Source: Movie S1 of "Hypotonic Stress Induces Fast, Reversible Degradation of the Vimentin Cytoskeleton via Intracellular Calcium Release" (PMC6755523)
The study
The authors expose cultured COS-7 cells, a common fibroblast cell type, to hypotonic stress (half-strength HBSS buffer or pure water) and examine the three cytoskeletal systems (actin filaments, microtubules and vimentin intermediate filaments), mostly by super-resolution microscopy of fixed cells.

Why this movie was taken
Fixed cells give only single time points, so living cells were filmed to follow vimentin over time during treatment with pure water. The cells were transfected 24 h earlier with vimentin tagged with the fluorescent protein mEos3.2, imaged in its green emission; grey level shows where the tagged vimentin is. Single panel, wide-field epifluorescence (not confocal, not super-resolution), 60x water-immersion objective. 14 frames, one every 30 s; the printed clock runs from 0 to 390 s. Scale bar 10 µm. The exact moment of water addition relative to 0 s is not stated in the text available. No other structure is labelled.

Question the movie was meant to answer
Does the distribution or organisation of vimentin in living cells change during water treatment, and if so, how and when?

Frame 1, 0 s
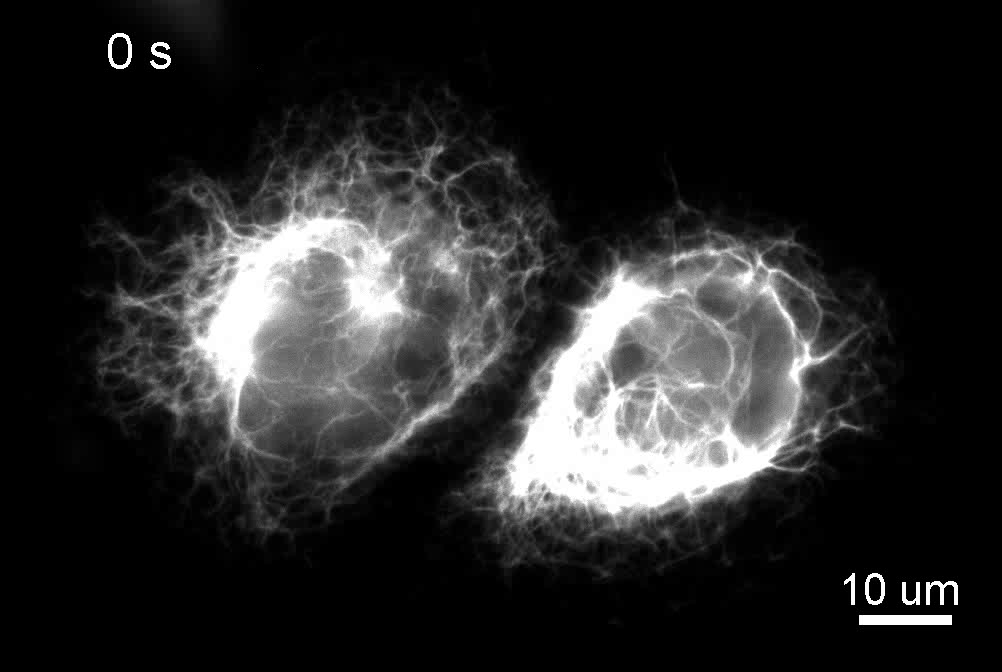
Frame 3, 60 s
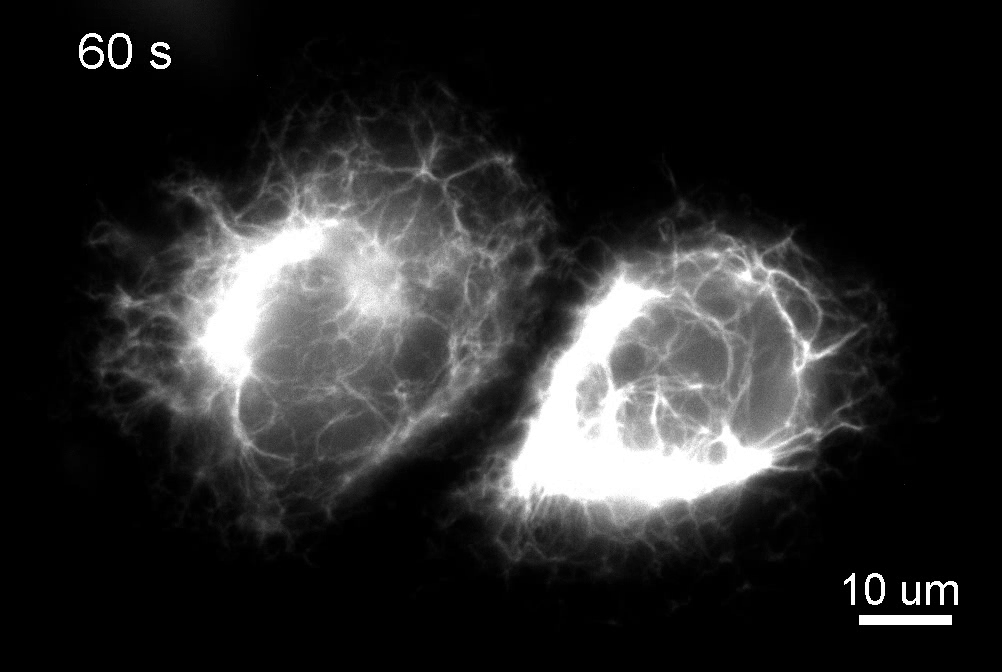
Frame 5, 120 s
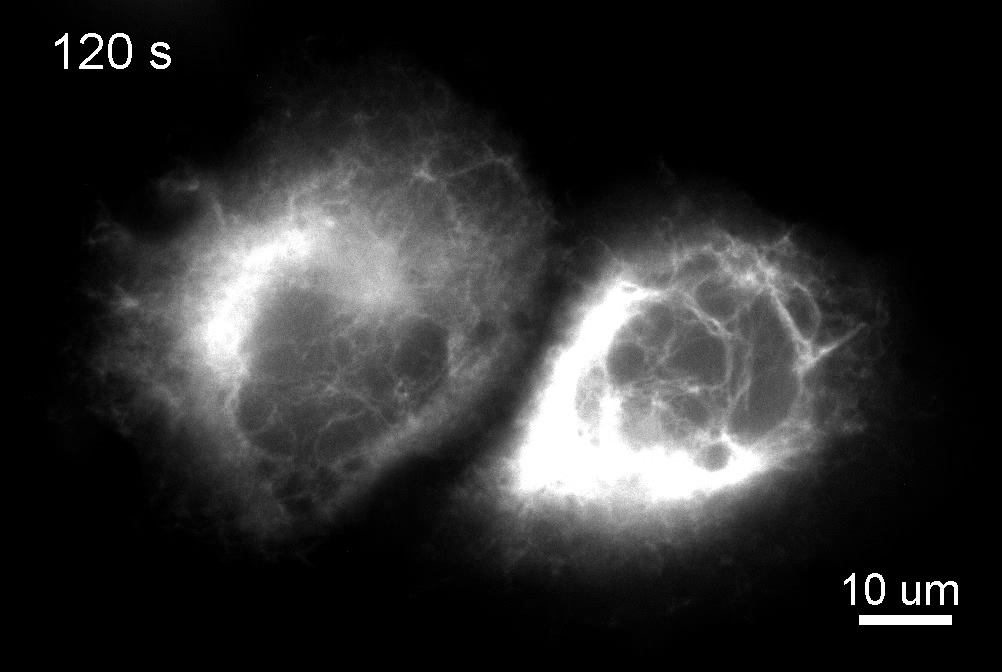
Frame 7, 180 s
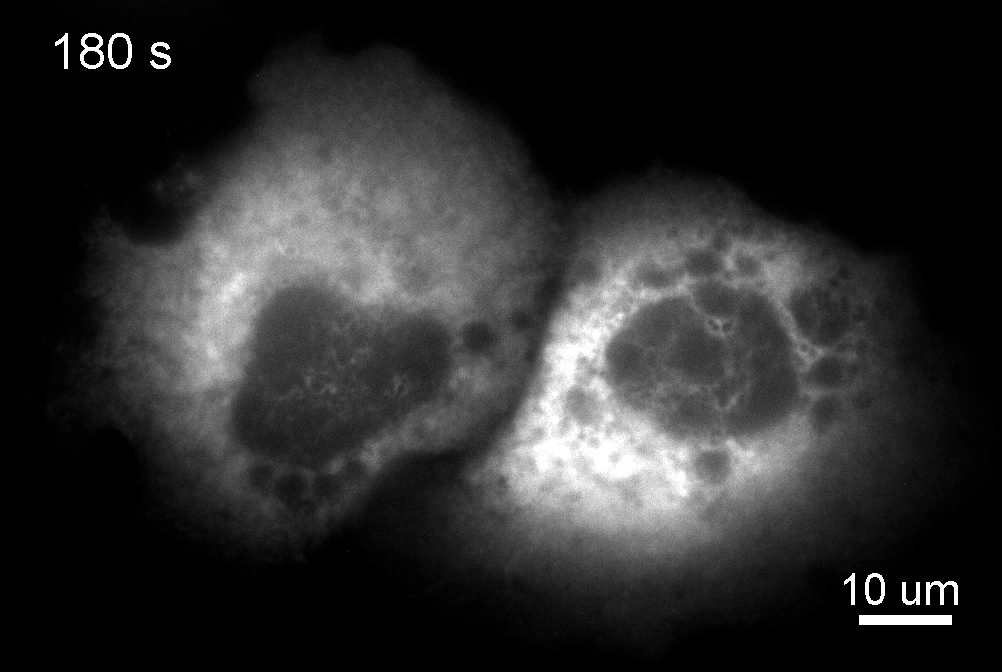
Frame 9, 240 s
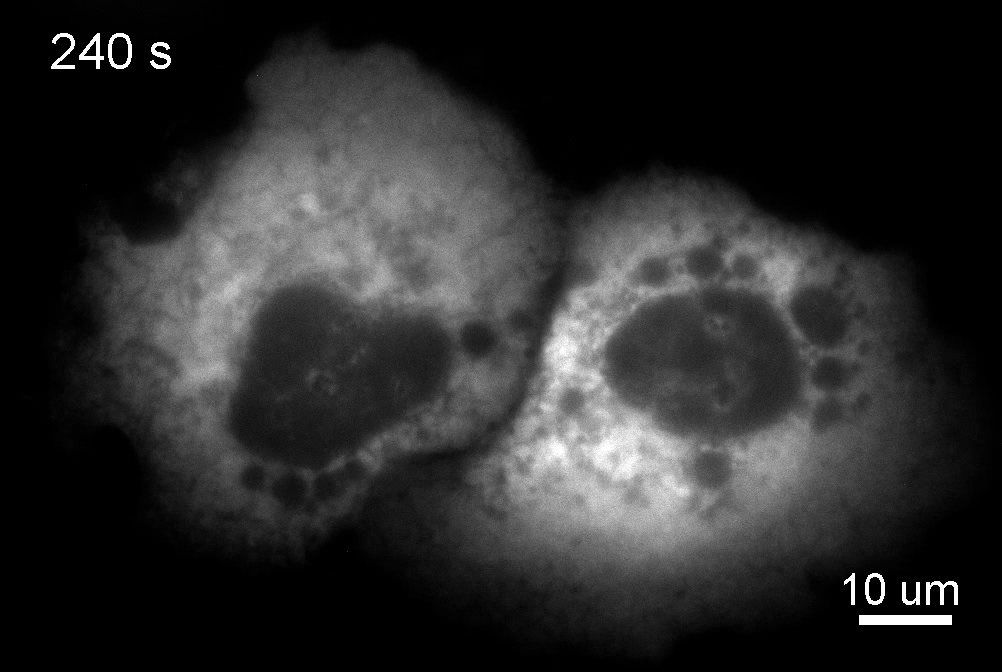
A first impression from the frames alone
In the left cell the dense perinuclear vimentin loses definition before some thin peripheral strands, the reverse of the order expected if bundling protects. Seen: by 60-90 s the crescent and the bright spot next to it have become smooth haze, while the node and thin spokes farther out stay sharp to 90 s and faintly to 120 s. In the right cell the thick ring outlasts the fine filaments. Bundling alone therefore does not explain which filaments survive. Inference: the perinuclear pool may be less cross-linked or more phosphorylated, dilution may not be uniform, or tension and linkers such as plectin may stabilise the spokes. Greater upward swelling near the nucleus could also blur the crescent selectively.

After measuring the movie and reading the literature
One bright vimentin spot blurs before outer strands
In 1 of 2 water-treated cells, a bright patch of vimentin beside the nucleus turns to haze about one 30-second frame or more before a star of thin outer strands, but whether it dissolved or went out of focus is untested, the main dense band is overexposed at that time, and in both cells detail over the nucleus tends to last longest.

Pure water dissolves vimentin in both cells within about three minutes. The first reader saw dense perinuclear vimentin in the left cell lose definition before thin outer strands, against the idea that bundling protects. Deciding this needs z-stacks, unsaturated images and more cells; none exists. The counts are one spot and one crescent, in 1 of 2 cells of one movie.

The crescent cannot be judged: it is 50-59% saturated to 90 s, and clipping alone makes it smooth. Its visible outer edge fades slightly earlier than the outer mesh at 60-90 s and overlaps it by 90-120 s, a result that leans towards the first reader.

The bright spot does lose detail early. It is smooth by 90 s while nearby strands and the star-shaped node remain sharp. With a fixed saturation mask its filament signal falls to 0.56, against a median of 0.79; 0 of 114 other windows fall as low, although 2 of 100 do with the finest filter. My first value, 0.47, was inflated by a changing mask. By 90-120 s, 17 of 114 windows match the spot, so its lead is about one frame over most of the mesh and longer only over the node and the strands over the nucleus.

The wider order is the reverse of the claim. Filament detail lasts longer over the nucleus in 2 of 2 cells: 0.90 against 0.76 and 0.89 against 0.82. Brightness predicts survival in 1 of 2 cells, so bundling is neither supported nor refuted.

Why the spot blurs is untested. Its brightness declines steadily and implanted strands would be visible through its haze, which favour dissolution. Wide-field optics, the change in texture between 0 and 30 s and the brightness that remains after all filaments have gone favour thickness or height. Early changes round the nucleus in DIC of other water-treated cells make height change plausible. I prefer the ordinary reading at 60% and give local dissolution 25%. Phosphorylation, plectin and uneven dilution are not measured.

The paper shows these frames (Figure S3) and reports only disruption within about 180 s; its other figures plot no order of loss. The nearest opened paper, on giant axonal neuropathy fibroblasts, reports perinuclear aggregates outlasting filaments. A later study of the same tag and cell type describes two-minute disassembly. What is left as new is one spot's timing, of low interest as it stands.

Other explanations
Exclusive shares, with the best explanation at 60%.
(1) Genuine early dissolution at the spot, 25%. FOR: 0 of 114 windows as low; central brightness falls 229, 219, 214, 202, 193 from 0 to 120 s (early values clipped); the crescent edge is also slightly early. AGAINST: no z; one spot in 1 of 2 cells; its brightness over surroundings persists after filaments are gone (164 versus 98 at 210 s), as thickness would give.
(2) Intact filaments merely moved out of focus, 10%. FOR: NA 1.2 wide-field, and DIC of other cells shows a changed nuclear region by 40 s in water. AGAINST: neighbouring strands sharp; the blur fit was poor and hit its limit, so neither accepted nor excluded.
(3) General perinuclear-first rule from weaker cross-linking or phosphorylation, 5%. AGAINST: detail over the nucleus lasts longest in 2 of 2 cells. FOR: only spot and crescent edge. Phosphorylation, plectin and dilution not measured.
Not ranked: bundling protects, 1 of 2 cells by brightness; thickest bundles are clipped. Drift and bleaching rejected.

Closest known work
Nearest: PMC9664965 (opened, passages), giant axonal neuropathy fibroblasts in hypotonic water: cytoplasmic filaments go, perinuclear aggregates persist. Same question; opposite order to the spot; pathological aggregates, fixed cells. 
PMC11257561 (opened, passages): same tag and cell type, disassembly in about 2 min, dispersed by 3 min, ascribed to ionic strength; no spatial order in the passages returned; its figures were not seen. 
PMC12127793 (opened, passages): more peripheral than perinuclear filaments laterally constrained, no hypotonic stress. 
PMC6755523 (source, opened): global dissolution. 
Left as new: only that one juxtanuclear spot in one healthy COS-7 cell lost resolvable detail early.

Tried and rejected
Spot ratio 0.47 replaced by 0.56 with a common saturation mask. A check's '0 windows as low' is void because its spot ratio was undefined. Whole-image drift was fooled by overlaid text; redone. Blur-fit not used. Contrast divided by mean rejected, since soluble haze raises the mean. Late vacuole texture sets a floor, so low ratios after 90 s do not rank regions. Frame 1 is more compressed, so ratios start at 30-60 s.

